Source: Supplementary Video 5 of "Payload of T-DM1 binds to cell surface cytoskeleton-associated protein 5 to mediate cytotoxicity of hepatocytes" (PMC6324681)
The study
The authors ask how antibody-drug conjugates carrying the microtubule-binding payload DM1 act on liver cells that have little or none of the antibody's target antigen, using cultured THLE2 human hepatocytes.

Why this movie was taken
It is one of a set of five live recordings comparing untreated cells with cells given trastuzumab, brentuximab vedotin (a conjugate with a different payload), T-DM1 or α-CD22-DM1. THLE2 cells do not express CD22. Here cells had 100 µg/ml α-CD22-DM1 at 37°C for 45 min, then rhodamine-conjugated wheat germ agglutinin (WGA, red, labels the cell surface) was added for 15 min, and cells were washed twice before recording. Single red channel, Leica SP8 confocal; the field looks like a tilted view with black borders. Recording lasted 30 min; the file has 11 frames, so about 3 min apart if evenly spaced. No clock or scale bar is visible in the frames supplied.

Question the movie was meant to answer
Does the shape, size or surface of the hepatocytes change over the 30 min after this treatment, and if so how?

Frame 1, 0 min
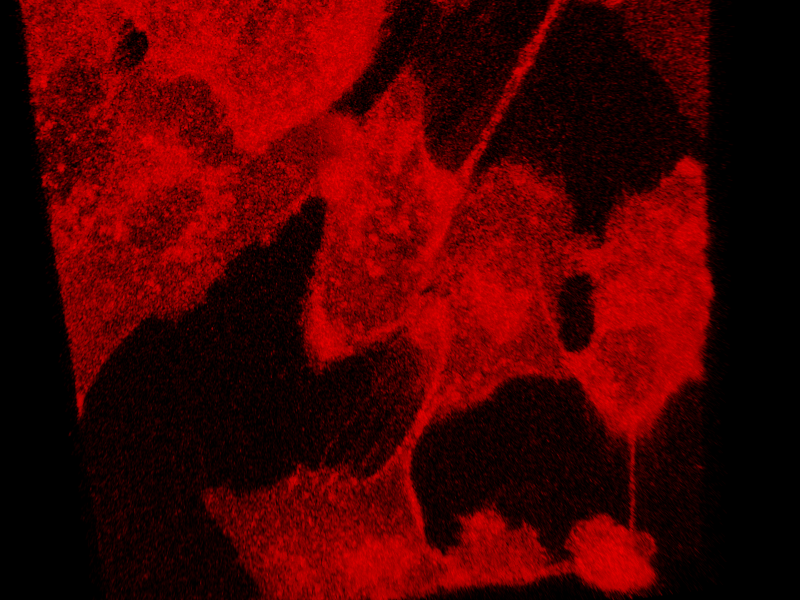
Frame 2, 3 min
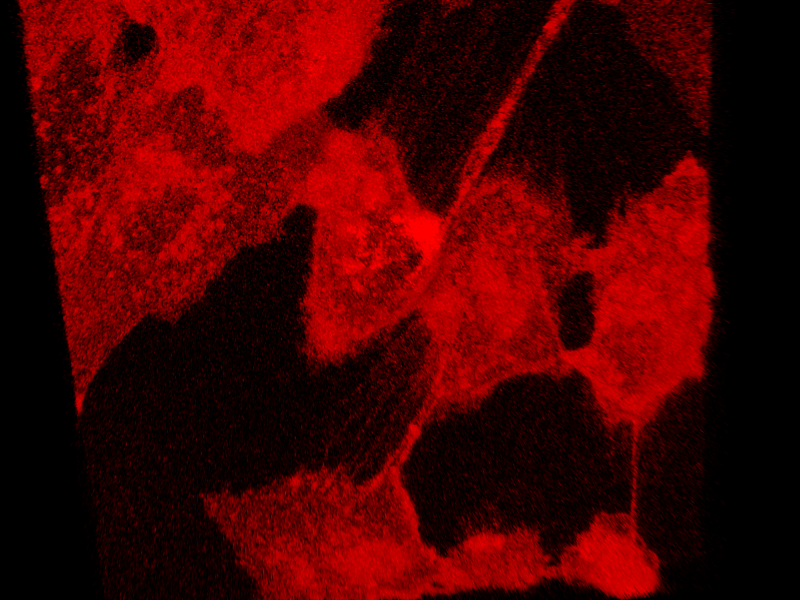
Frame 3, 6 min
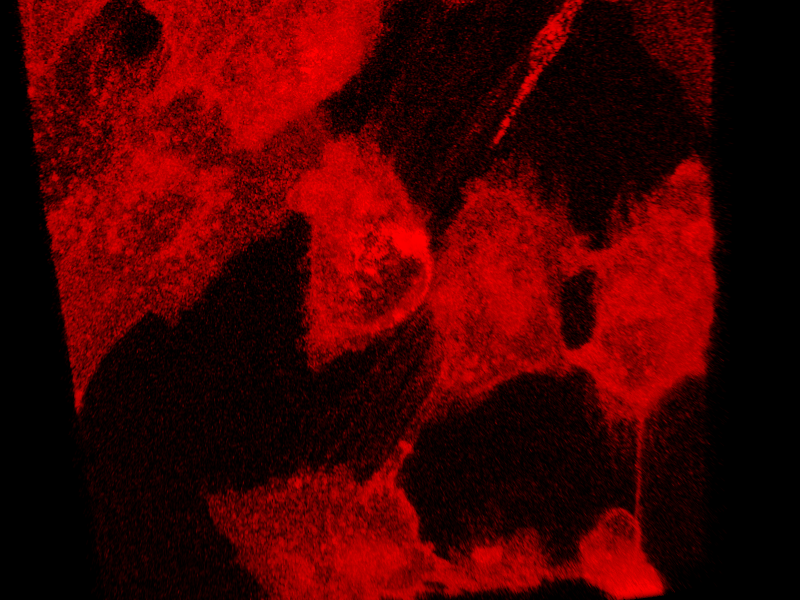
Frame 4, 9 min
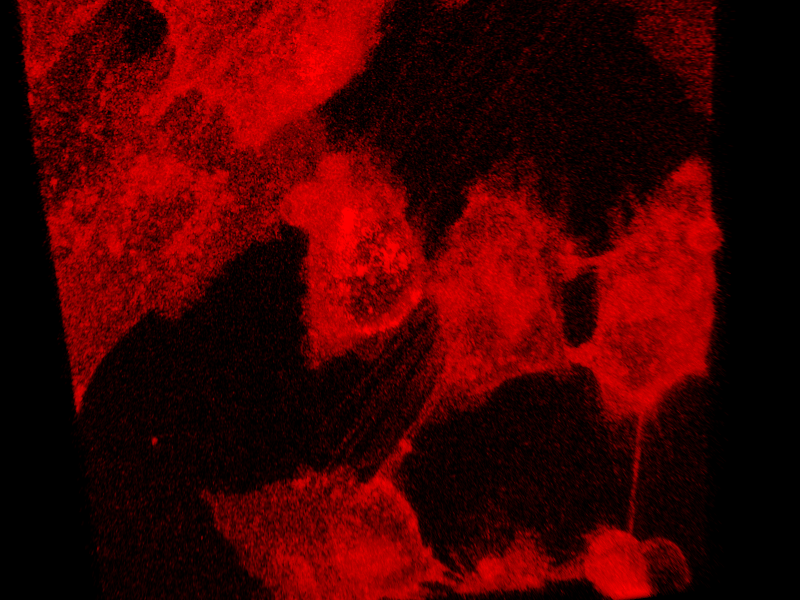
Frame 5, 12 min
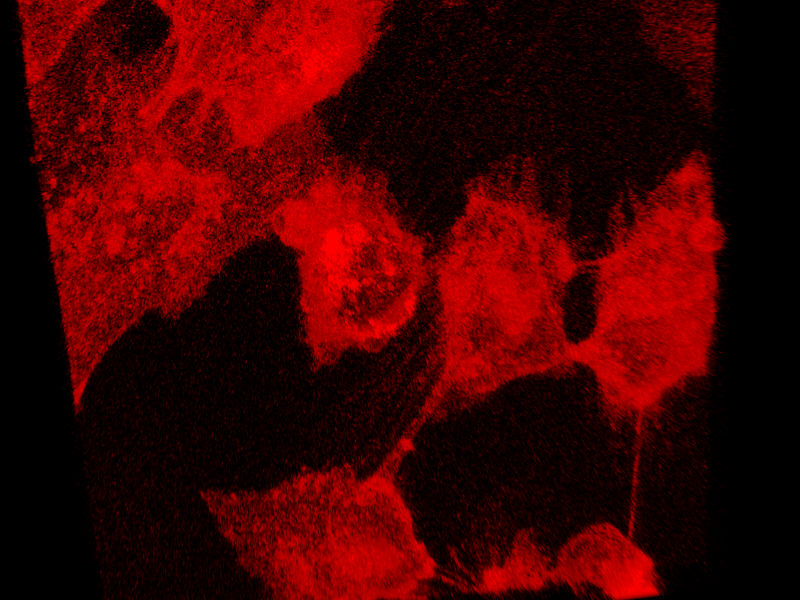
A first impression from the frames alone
Vigorous blebbing follows loss of the central cell's mechanical links, while still-pinned neighbours do not bleb. Seen: the central cell withdraws its protrusion and loses the strand by 6 min. Thin-walled bulges appear from 9 min, and blebbing along much of its edge comes at 18 min, after its waist contact with the neighbour has opened. The neighbour also retracts, but becomes straight-sided and pinned at its corners behind fringes, without comparable blebs. Inference: one contractile drive may have two outputs. Cells still anchored put it into straight edges and fibres, while cells that lose anchorage turn it into cortical pressure and blebs. That would make adhesion, rather than drug uptake, the source of cell-to-cell variability. The order could also be coincidence or a shared cause.

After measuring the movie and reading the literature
Treated liver cells bleb while still tethered
One drug-treated liver cell pulls in and then bubbles at its surface while its neighbour does not, but all six bubbling sites picked out in two treated movies still had some visible attachment, so loss of anchorage is not shown to be the trigger.

The test that would settle this finding, cutting links while watching adhesion and contractility markers, was not part of these movies. What follows is description and inference.

The movie shows human hepatocytes after a DM1-carrying antibody with no target on them. The field matches Figure 6A, where arrows mark this central cell.

The visible core is right. The cell withdraws a protrusion, a strand beside it disappears between 3 and 9 minutes, a thin-walled bulge appears at 9 minutes and the largest burst comes at 18 minutes. New coverage peaks at 1,087 pixels there, while the right-hand neighbour gains almost nothing. Of five measured cells, two bleb.

The stronger story fails in three places. The strand retracts up and out of the field, so it is probably another cell's process. The first bulge appears while the waist contact is still 18 to 56 pixel rows wide, whichever threshold is used. And the bottom-right cell has blebs from the first frame while its strand lasts throughout. Adding the T-DM1 movie, all six bleb sites that I picked by eye still had some visible link.

Some evidence favours the first reader. The main burst does coincide with the near-loss of broad contact. Where onset can be read, four of four sites retract or partly lose contact before they bleb. One fringed T-DM1 cell stays largely bleb-free. In the untreated movie a process retracts without blebs.

I favour a shared cause: contraction that produces retraction, broken contacts and blebs in parallel. It is an inference. Area loss does not prove it: all five cells here lose area, but by the same measure the controls lose 10 to 34% of covered area. The drug link rests on blebs, which are clear only in the two DM1 movies, and on higher median new coverage, with single control frames overlapping T-DM1.

The paper reports rapid shrinkage and blebs for both DM1 conjugates, but in the passages found neither their order nor any anchored-versus-loose comparison. The nearest known result is in endothelial cells: a microtubule disruptor drives contractility into stress fibres or, in some cells, blebbing with disrupted adhesions. In related work blocking integrin stopped blebbing, which argues against simple loss of anchorage as trigger.

What is left is descriptive: a few cells, two movies, unblinded choice, and sampling close to a bleb's lifetime. 'Held cells do not bleb' is excluded for these cells; a weaker bias from broad attachment is untested.

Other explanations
1. Loss of broad anchorage turns tension into blebs (first reader). About 15%.
For: central versus neighbour; main burst coincides with near-loss of broad contact; retraction first in 4 of 4 readable onsets; T-DM1 far-left cell; T-DM1 fringed cell largely bleb-free; untreated process retraction without blebs suggests treatment is also needed.
Against: 6 of 6 bleb sites still linked; bottom-right blebs from frame 1 on a lasting strand; T-DM1 side-held cell and straight pinned edge bleb, though both had partly retracted; integrin-blocking cRGD prevented blebs in endothelial cells. Decisive test, cutting links, cannot be run.

2. Per-cell dose or membrane damage. About 15%. For: only about 11% of treated cells take up large dextran (Fig. 6D). Against: nothing direct; no per-cell uptake was imaged here.

3. Rounding or height favours blebs, or makes them easier to see. About 8%, likely contributory. For: most blebs sit on rounded bodies. Against: T-DM1 straight edge.

4. Imaging artefact. About 2%. Small drift, discrete walls, few such events in controls.

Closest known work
Nearest: PMC7303175 (opened at bleb/stress-fibre passages). Same: a microtubule disruptor (CA4P) activates RhoA/ROCK contractility, forming stress fibres, and in some cells blebbing with disrupted focal adhesions; junctions break. This is the 'one drive, two outputs' idea, cited there to earlier work. Differs: endothelial cells, small molecule, no single-cell order of tether loss.

PMC7339229 (opened at relevant passages). Same: microtubule depolymerization gives contraction, then blebs 2-10 min later; FAK called a switch between blebbing and stress fibres. Differs: cRGD blocks blebbing, so integrin engagement promotes it there.

PMC6324681 (opened, source). Same movie and cell; shrinkage and blebs. No order, no cell-to-cell comparison.

PMC3522013 and PMC13286362: search abstracts only, not opened; contractility and amoeboid/bleb states in tumour cells.

Left as new: only the descriptive timing in one hepatocyte and the tethered blebbing sites, under a DM1 conjugate.

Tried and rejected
- Strand loss as the central cell losing its own tether: the tip retracts away from it.
- Waist opening as trigger of the first bulge: contact is 18-56 rows wide then, at any threshold tried. Not rejected for the 18-min burst.
- Area loss as evidence of drug-specific contraction: dropped, because controls lose 10-34% by the same measure. Bleaching does not explain the five cells here: core intensity is steady or up in four, down in bottom-right, and per-frame thresholds give the same sign.
- New-coverage gain as a complete bleb detector: finds the obvious blebbers, but gives zero on the visible T-DM1 right-hand bleb, which rises over retraction residue (a check against 17). A zero for the neighbour is therefore supporting only; it was also checked by eye.
- Cross-movie gain is approximate: thresholds scaled per movie and frame intervals probably differ.
- Duplicate frames and drift: not found.

